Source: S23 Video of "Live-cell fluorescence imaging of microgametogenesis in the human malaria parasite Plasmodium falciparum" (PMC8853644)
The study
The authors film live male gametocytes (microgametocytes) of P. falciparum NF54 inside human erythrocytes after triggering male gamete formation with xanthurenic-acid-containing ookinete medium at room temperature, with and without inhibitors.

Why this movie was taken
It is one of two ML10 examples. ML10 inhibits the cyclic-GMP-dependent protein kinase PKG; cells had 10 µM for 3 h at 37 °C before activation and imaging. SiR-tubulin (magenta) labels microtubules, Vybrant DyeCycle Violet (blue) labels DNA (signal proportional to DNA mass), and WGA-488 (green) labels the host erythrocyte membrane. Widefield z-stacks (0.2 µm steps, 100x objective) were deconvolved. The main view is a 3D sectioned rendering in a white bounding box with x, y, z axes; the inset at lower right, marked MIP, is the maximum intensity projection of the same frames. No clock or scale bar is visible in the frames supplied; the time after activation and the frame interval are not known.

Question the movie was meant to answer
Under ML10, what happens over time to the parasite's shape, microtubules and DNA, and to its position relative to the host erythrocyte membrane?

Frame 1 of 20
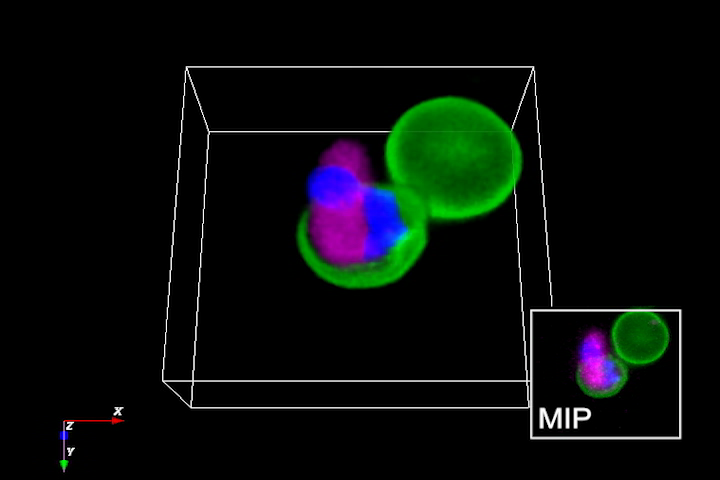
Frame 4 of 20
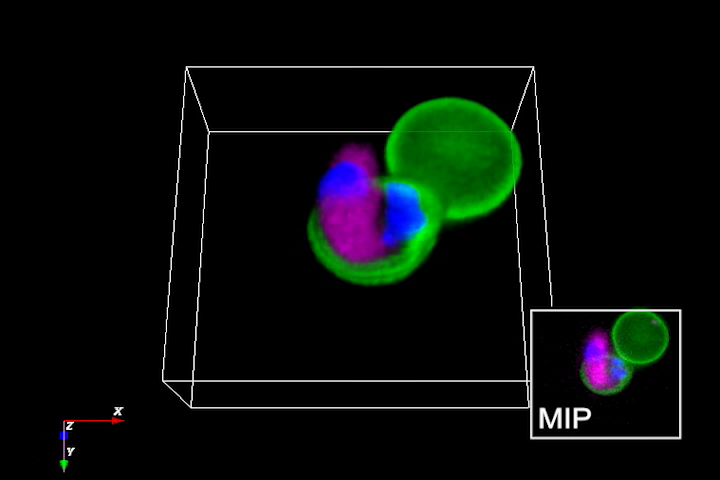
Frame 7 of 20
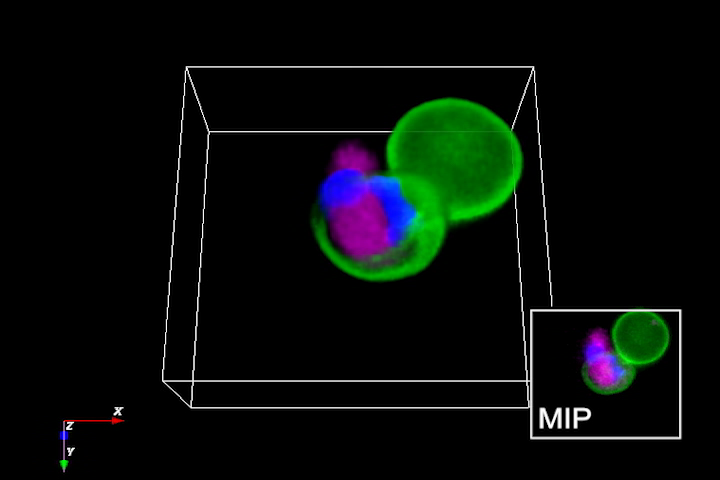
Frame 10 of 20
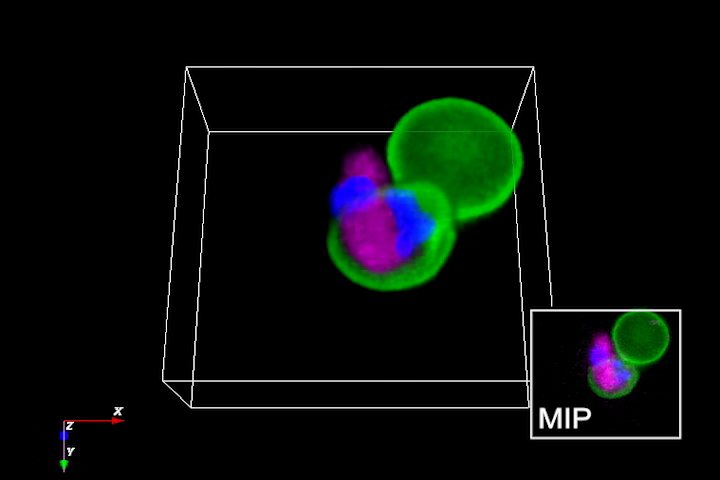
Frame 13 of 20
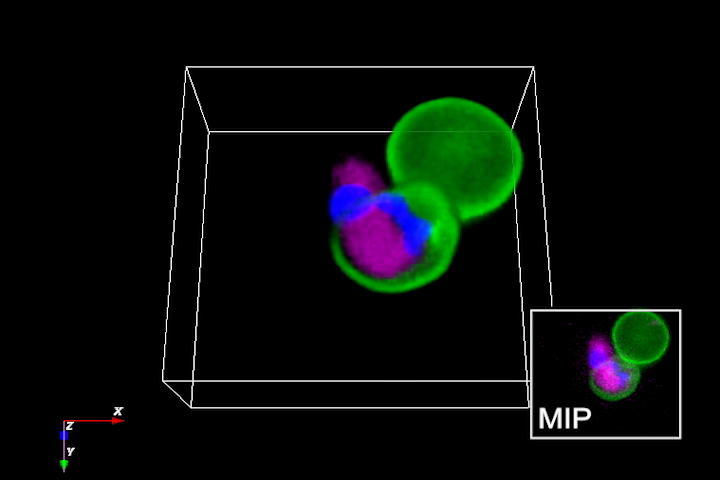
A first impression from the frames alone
A second DNA-dye-positive structure lies in the host compartment beside the gametocyte. Seen: a large angular patch stays inside the cup, travels with host and parasite, and in frame 4 is separated from much of the tubulin body by a dark gap. It has no obvious tubulin of its own. Known: a mature gametocyte normally has one nucleus and a mature erythrocyte has none. Inference: it could be a co-infecting parasite, dye trapped in residual host cytoplasm (the bib-like remainder beside a gametocyte), or a displaced nuclear lobe. Its angular, non-round outline fits material filling a space better than a nucleus. If it is not DNA, automated DNA-content measurements on such cells would be misleading.

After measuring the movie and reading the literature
Second DNA signal beside a malaria gametocyte
In one red blood cell holding a drug-stopped male malaria parasite, a second clump of DNA dye made of two or three beads lies beside the parasite's own nucleus; a second parasite in the same cell is the likeliest explanation but is untested.

What cannot be tested comes first: without optical sections, brightfield or a nuclear-envelope marker, the identity of this object stays open.

A mature male gametocyte should have one nucleus, and its red-cell host none. In this one ML10-treated cell, half out of its erythrocyte, a second DNA-dye signal is seen inside the host cup in 7 of 7 distinct stacks; the 20 frames are held repeats. Its projected signal is about 0.7-1.15 times that of the gametocyte nucleus, excluding one badly split stack. It is separate from the nucleus in 3 of 7 stacks and joined in projection in 4 of 7.

Two parts of the first description need correction. The angular block comes mostly from a saturated 3D rendering: the paper's single-channel panel of this cell shows two or three small beads. And in projection a dim SiR-tubulin lobe covers the beads, red 64-134 against 0-2 in background and the neighbouring erythrocyte, although this could be blur or out-of-plane gametocyte.

A second parasite sharing the erythrocyte is the likeliest cause (about 50%, inference). None of 3 suitable drug-treated movies repeats the finding, as expected of a chance co-infection but equally of any rare oddity. In S20 the host lumen beyond a partly emerged gametocyte shows neither dye (1 cell), which disfavours trapped dye. Dye-positive bodies lie in or on other erythrocytes, and the Methods describe no N-acetylglucosamine step.

Measurements against it: the projected bridges, a nucleus-to-patch distance falling from 30 to about 26 pixels, and red over the patch being highest when it lies closest to the tubulin body. These leave room for the main rival, that the beads are the gametocyte's own lobed or fragmented nucleus. Male nuclei do have long extensions, but by stage V the nucleus is reported as near-spherical with chromatin puncta inside it, and its DNA stain as small.

The source paper prints the object in Fig 4Bi and S3B without discussing it in the passages read. The nearest known result is an erythrocyte co-infected by two gametocytes that leave through one hole (PMC4194377). What is left as new is one candidate example beside an arrested gametocyte. DNA-dye intensity was measured per cell on projections, so such a cell could be over-counted if included, which is unknown. A z-slice view of the raw stack and brightfield for haemozoin would decide it.

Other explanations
1. The gametocyte's own nucleus is lobed or fragmented, or chromatin is extruded (about 28%). For: projected bridges in 4 of 7 stacks; male stage IV-V nuclei have a bulb with long extensions (PMC11695595). Against: that paper notes a small, localised DNA stain compared with the nuclear marker; the nucleus is reported near-spherical by stage V with chromatin as puncta inside (PMC9419145); patch signal is about equal to the whole nucleus.
2. Dye or stained material in residual host cytoplasm (10%). For: lies in the host side, host membrane open. Against: discrete beads; no dye in S20 host lumen (1 cell).
3. A second gametocyte in the erythrocyte (5%). For: such co-infection is reported (PMC4194377). Against: several small beads, no second falciform body.
4. Parasite or debris above, below or outside the cup (5%). For: z poorly resolved. Against: stays within the WGA outline in 7 of 7 stacks.
5. Purely rendering or bleed-through (2%). Against: separate DNA-channel panel. Rendering does create the solid angular look.

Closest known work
PMC4194377 (opened by keyword), nearest: WGA-stained P. falciparum gametocytes; erythrocytes co-infected by two gametocytes, both gametes leaving by one opening. Same: two parasites in one host at egress. Differs: two rounded gametes, not beaded DNA beside an ML10-arrested gametocyte; asexuals were removed with N-acetylglucosamine. Left as new: only one candidate example, of unproven identity, beside an arrested gametocyte.
PMC11695595 (opened by keyword): extended male gametocyte nuclei; supports the lobed-nucleus rival.
PMC9419145 (opened by keyword): chromatin puncta within one nucleus that re-rounds by stage V.
PMC8853644 (source, opened): pictures the object; no comment in passages read.
Searches for gametocyte plus asexual co-infection gave no closer title or opening.

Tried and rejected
Counting 20 frames as independent: rejected, 7 distinct stacks. Solid 3D outline as shape evidence: rejected after S3B showed beads. Patch/nucleus ratio as DNA content: not accepted (display scaling, saturation). Decline of the ratio from 1.06 to 0.70 as biology: rejected; segmentation, bleaching or z could cause it. Dim red lobe as proof of a second cell body: not accepted, blur not excluded. Automatic blue-body counts gave false hits (axis arrows, inset nuclei, a body at the box edge in S24), so counts were checked by eye. First run of the inset analysis failed with an error and was rerun.

